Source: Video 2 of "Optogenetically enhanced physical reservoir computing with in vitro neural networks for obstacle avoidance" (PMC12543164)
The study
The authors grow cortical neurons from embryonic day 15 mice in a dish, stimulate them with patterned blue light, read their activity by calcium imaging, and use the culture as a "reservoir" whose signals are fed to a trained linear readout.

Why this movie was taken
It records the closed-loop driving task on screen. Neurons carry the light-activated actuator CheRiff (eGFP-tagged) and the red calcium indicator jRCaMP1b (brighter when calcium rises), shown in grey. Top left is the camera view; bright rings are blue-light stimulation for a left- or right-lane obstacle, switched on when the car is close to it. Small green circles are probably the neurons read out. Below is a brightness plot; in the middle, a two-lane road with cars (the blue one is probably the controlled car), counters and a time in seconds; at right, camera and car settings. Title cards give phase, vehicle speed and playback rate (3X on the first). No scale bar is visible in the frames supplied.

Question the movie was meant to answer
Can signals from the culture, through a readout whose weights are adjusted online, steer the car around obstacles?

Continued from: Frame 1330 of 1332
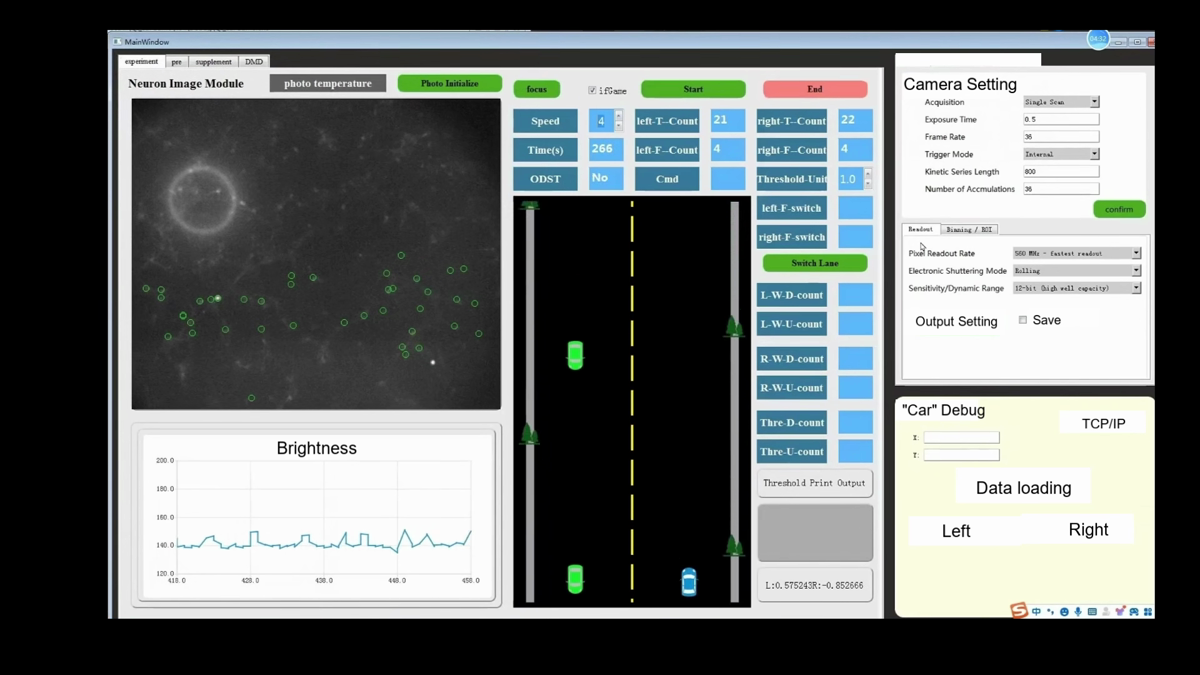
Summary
Cultured cortical neurons act as a reservoir: blue light should open CheRiff and make lit cells fire, calcium entry should brighten jRCaMP1b, and a readout turns the signals into L and R. The culture came into view in a network-wide burst with no ring on, which faded over about 4 s. During rapid adjustment L climbed from -0.97 to above zero in two left pulses, R more slowly, and the car changed lane when an output passed zero. Driving was poor: one success and five failures by 45 s. In fine-tuning it scored 11 more successes and one failure by 101 s. A left pulse at 98 s coincided with a second network-wide burst, in which the circled cells roughly doubled their contrast. With adjustment announced as paused, counts rose by 31 successes and two right-lane failures by 266 s; 19 of those successes were off screen. Neurons inside the left ring stayed brighter for 2–3 s after left light ended, a real calcium response, but ordinary pulses produced no measurable rise in the circled cells.

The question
Partly. Signals reaching the readout do steer the car once weights are tuned: one success and five failures by 45 s (frame 676), then 42 successes and three failures by 266 s (frame 1330). Frames 1102 and 1330 show opposite outputs for the two patterns. With weights said to be fixed, the on-screen part holds twelve scored moves, two of which came too late and were also counted as failures, so ten were clean. The authors report 31 of 33 for this phase, which matches the counters' change since 101 s. The movie does not prove that neuronal activity carries the information. The circled cells stay flat during ordinary pulses, yet the haze around them differs between the two rings in every pulse, enough by itself to tell left from right. It is one culture with no control, much of the run is unseen, and nothing shows synaptic learning.

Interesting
1. The outputs behave more like the light than like calcium. After the burst at 98 s, L fell to its resting level while the circled cells still kept about 80% of their rise. A readout of rapid change, or scattered light, could explain this; I favour scatter moderately, because the processing is hidden. Block spikes with tetrodotoxin, block glutamate receptors, or repeat in cells lacking CheRiff; a scatter signal should survive all three.

2. Only one of about 31 visible pulses coincided with a network-wide burst, and that trial was the one failure of fine-tuning. The burst is clear; whether the light evoked it is not. Similar cultures can spread evoked activity to unstimulated neurons (PMC6041400), and the study's other movie shows neurons brightening across the field after ring stimulation, so this culture may have been driven weakly or held back by inhibition. Record spikes on an electrode array, vary light power, and see whether partly blocking GABA-A receptors causes more bursts and worse driving.

3. The left territory's neurons kept a 2–3 s calcium tail throughout. The right territory's showed one only in the rapid phase, and both late failures were for right-lane obstacles. Weaker expression or adaptation on the right could link these, but shorter pulses and two events leave confidence low. Swap the territories between lanes and see whether the failures follow the cells.

